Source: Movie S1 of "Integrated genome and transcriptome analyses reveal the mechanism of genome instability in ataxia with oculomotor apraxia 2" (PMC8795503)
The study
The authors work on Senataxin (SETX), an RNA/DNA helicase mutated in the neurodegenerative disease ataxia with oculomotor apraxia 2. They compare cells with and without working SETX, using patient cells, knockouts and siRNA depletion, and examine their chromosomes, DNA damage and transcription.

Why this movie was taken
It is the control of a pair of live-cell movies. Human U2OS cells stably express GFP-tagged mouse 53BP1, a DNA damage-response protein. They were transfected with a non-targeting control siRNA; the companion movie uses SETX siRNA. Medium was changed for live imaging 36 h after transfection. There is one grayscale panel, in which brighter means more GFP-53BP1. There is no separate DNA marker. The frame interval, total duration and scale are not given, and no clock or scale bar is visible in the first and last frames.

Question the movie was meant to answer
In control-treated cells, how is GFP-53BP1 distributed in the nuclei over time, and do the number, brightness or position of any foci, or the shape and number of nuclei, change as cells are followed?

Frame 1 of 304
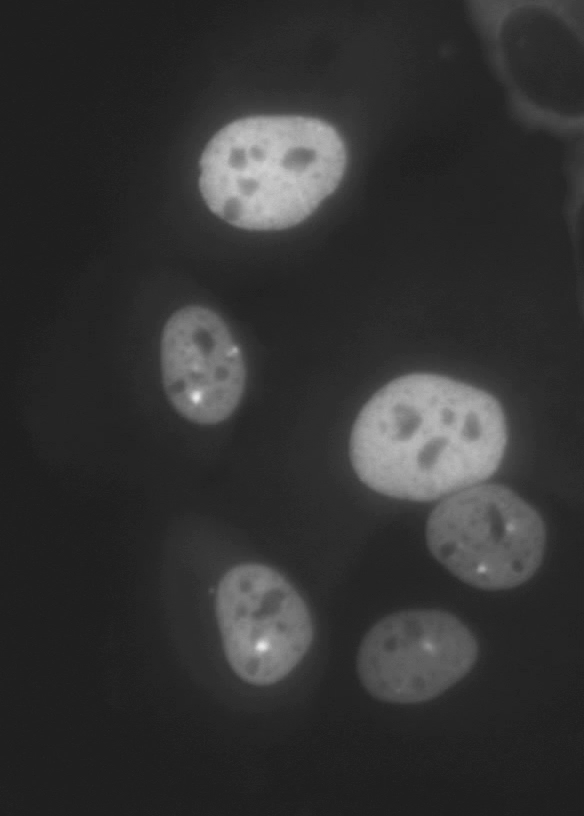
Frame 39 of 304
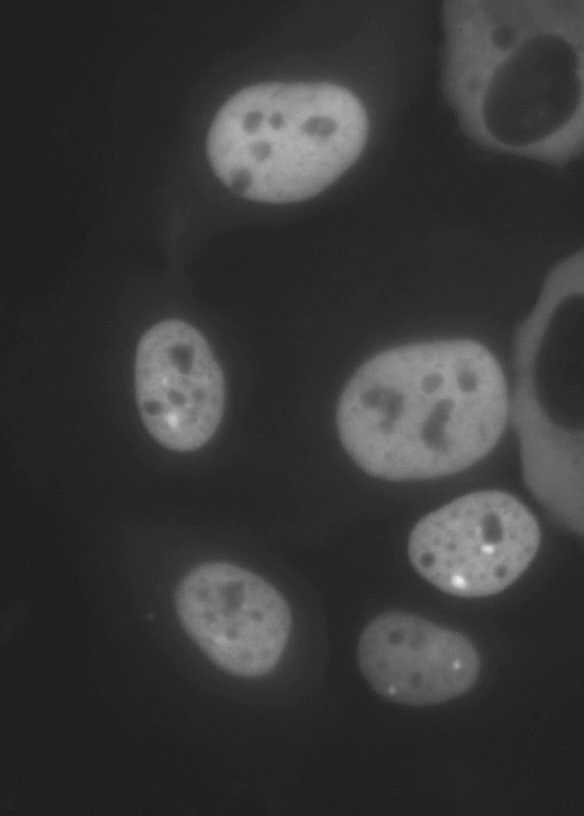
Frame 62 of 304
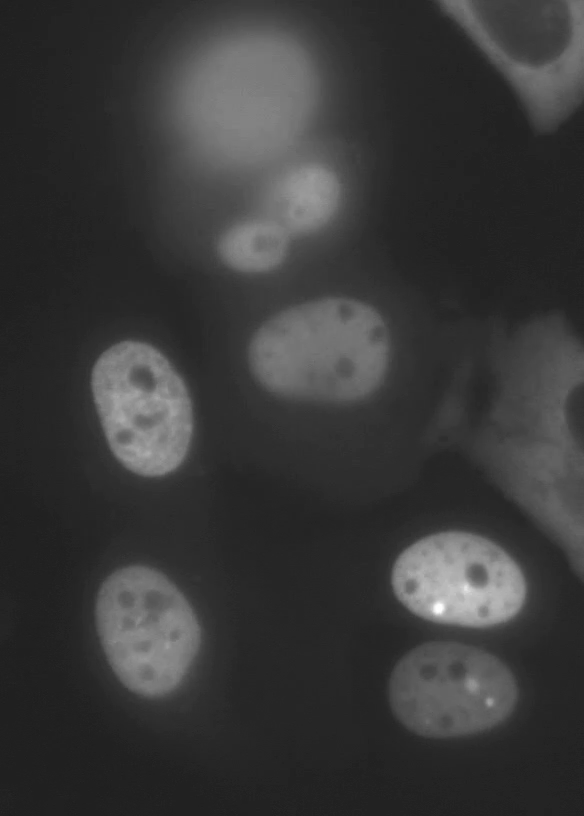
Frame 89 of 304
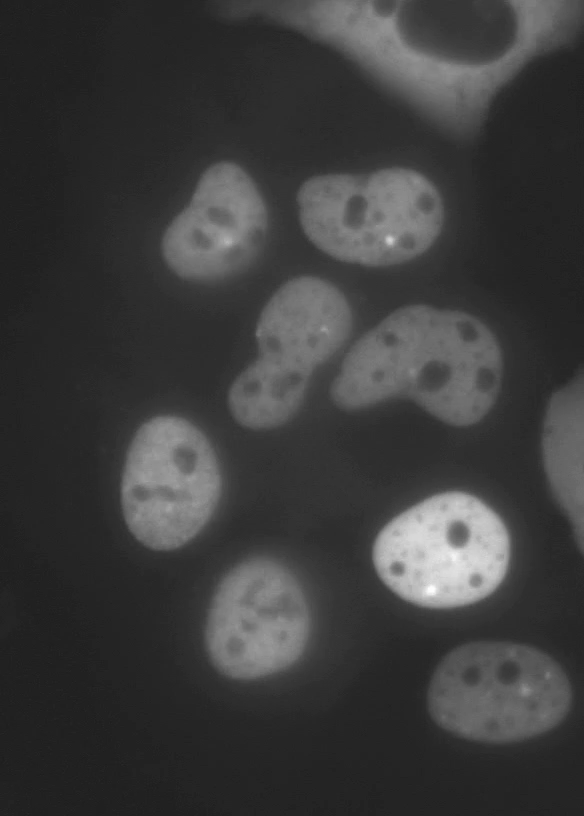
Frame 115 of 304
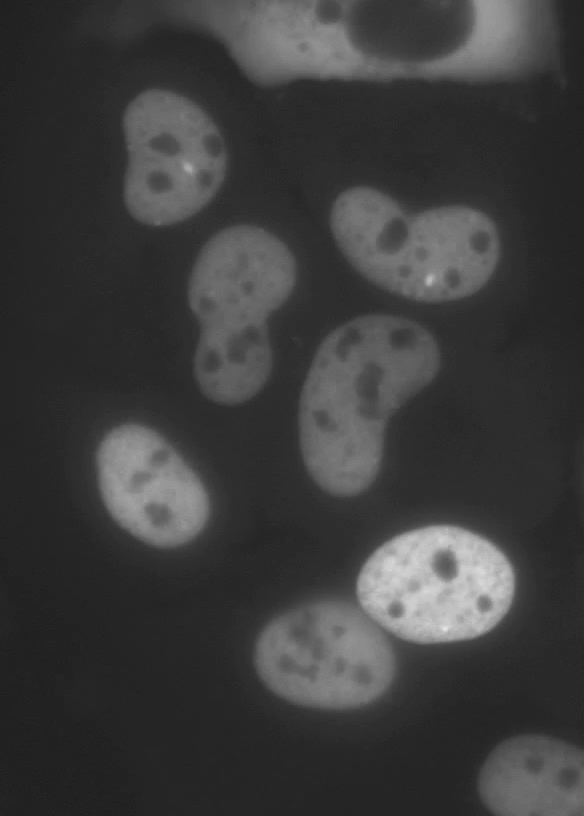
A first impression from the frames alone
Initial focus status separates slow from fast cells: all four focus-bearing nuclei stay in interphase for at least about 240 frames. Seen: the brightest cell divides at about frame 245 and the lower-left cell at about 290. The oval upper-left nucleus is only granular by 299-304. The dim lower-right nucleus, apparently the one that hugs the edge from frame 96 and enlarges, is still in interphase at 304. The two focus-free nuclei divide at about 57 and 69, and their daughters cycle in about 118-129 frames. The summary compared only two of the slow cells; including the other two makes the split four of four. Established: inherited replication damage can prolong G1 through p53 and p21. Inference: foci 36 h after transfection may mark a slow-cycling subpopulation in controls. Daughters born in the movie also carry foci but cycle quickly, so foci alone are not sufficient; transfection dose or stress before imaging may be the shared cause.

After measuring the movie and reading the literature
Focus-bearing starting cells take longer to divide
In one control movie, all 4 small starting nuclei with DNA-damage foci stayed undivided for at least about 240 frames while both large focus-free nuclei divided within about 60, but the small ones look newborn and the large ones about to divide, so whether foci have anything to do with the delay is untested.

No test of cause was possible: the movie has no phase marker, no birth times for the starting cells, no untransfected control and only six cells. The claim is limited to those six.

In them the observation holds. Two of 2 large focus-free nuclei enter mitosis at about frames 49 and 61. Four of 4 small focus-bearing nuclei are in interphase to about 240 or later: the brightest enters mitosis at about 242 and the lower-left at about 286; the upper-left is only granular at 304 and the lower-right is still in interphase. The lower-right nucleus is present and not round in every sampled frame. The upper-left one is briefly out of view, so a missed division is unlikely but not excluded. Chance alone gives this separation 1 time in 15, or 1 in 6 if the four are two sister pairs.

The contrast is confounded. At frame 1 the focus-bearing nuclei cover 7,600-9,400 pixels, the others 12,700-15,500. Small nuclei with 53BP1 bodies are expected in G1 (source Fig. 1B), and large ones near division. Foci would sort these cells even with no effect on timing. Against a strict phase rule, the SETX-siRNA movie has a large focus-bearing nucleus that divides soon after.

Phase does not explain the whole delay, since 4 of 4 daughters born in the movie needed only about 113-126 frames. Whether foci explain the rest is mixed. Against: the nucleus whose early foci vanish almost at once divides later than the one whose foci last to about 78, and two fast daughters had foci for about as long as the slow upper-left cell. For: the cell with the longest-lived foci has not divided; faint foci do return in the lower-left cell; and in the next generation two nuclei that keep foci stay small and undivided, while a sister that loses them is larger, though its outline is unreliable. None of eight second-generation nuclei divided by the end, and four had passed their mother's cycle length, but only by 7-15 frames.

The source passages and Fig. 1 do not report division timing; supplement figures were read as text only. The idea is published: RPE1 cells with a G1 focus have longer G1, and 41 of 50 arrested cells carry one. What remains is a small, confounded example of known biology.

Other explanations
1. Cell-cycle phase alone. For: size sorts 6 of 6 cells. Against: 4 of 4 small cells outlast twice the daughters' 113-126 frames or nearly so. As sole cause, about 10%.

2. Inherited replication damage slows G1 through p53/p21. For: published in RPE1; J, H and D keep foci and have not divided. Against: B versus C order; F1/F2 are fast with foci. p53/p21 not tested. About 50% as contributor to the extra delay.

3. Stress of transfection, medium change or light on cells in G1 at the start. For: all 4 starting small cells slow, both late-cycle cells divided. Against or neutral: no untransfected control; second-generation nuclei are also late (4 of 8 past their mother's cycle by only 7-15 frames), so slowness is not limited to the start. About 30%.

4. Lineage or chance. A-D may be two families and the fast daughters are two families; 1/15 or 1/6 by chance. About 15%.

5. Misidentification at the edges. D present and not round in all sampled frames; A has short unseen gaps. Under 5% that it changes the conclusion.

Rivals 2-4 overlap, so the figures do not sum to 100%.

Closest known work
Nearest opened: PMC5364389 (Barr 2017; passages). Live PCNA/GFP-53BP1 RPE1 cells: G1 cells with a focus have longer G1 than cells never showing one; 22% (50/222) enter post-mitotic arrest, 82% of those (41/50) with a focus; in 53% of mitoses at least one sister has a focus. Same: spontaneous foci accompany slow G1, live. Differs: RPE1, G1 measured directly, many cells, p21. What is left as new here: only that the pattern appears in six control-siRNA U2OS cells, confounded by phase.

PMC8219667 (2021; passages): uses U-2 OS cells; its introduction states that 53BP1-marked lesions are associated with tuning G1 duration and that S-phase entry is delayed or abolished with elevated inherited lesions, citing others.

PMC5751214 (2017 review; passages): bodies restricted to G1/G0, linked to p21, CDK2 and quiescence; G1 heterogeneity in cycling cells is not p21-dependent.

Not openable: PMC5815429 (Lezaja & Altmeyer 2018; title only) and PMC5533606 (Arora 2017; citation only).

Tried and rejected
Automated tracking of crowded second-generation nuclei merged neighbours (15,000-25,000 px): g1-g4 areas and early J/H/I values not used; K's area is doubtful. Focus totals for F1, F2, E1, E2, J, H, I, K come only from frames passing an area filter. The A track failed at 226; views replaced it. Peak counts are inflated by granular chromatin (A 61-76, C 121-151), so maximum contrast was used; it is focus-sensitive and B is often slightly blurred. Movie 2 segmentation failed for the bright right nucleus at frame 16, and its dim cell has noisy contrast. Spliced frames: rejected. Missed division of D: rejected on sampled frames. No calls remained for further tests.

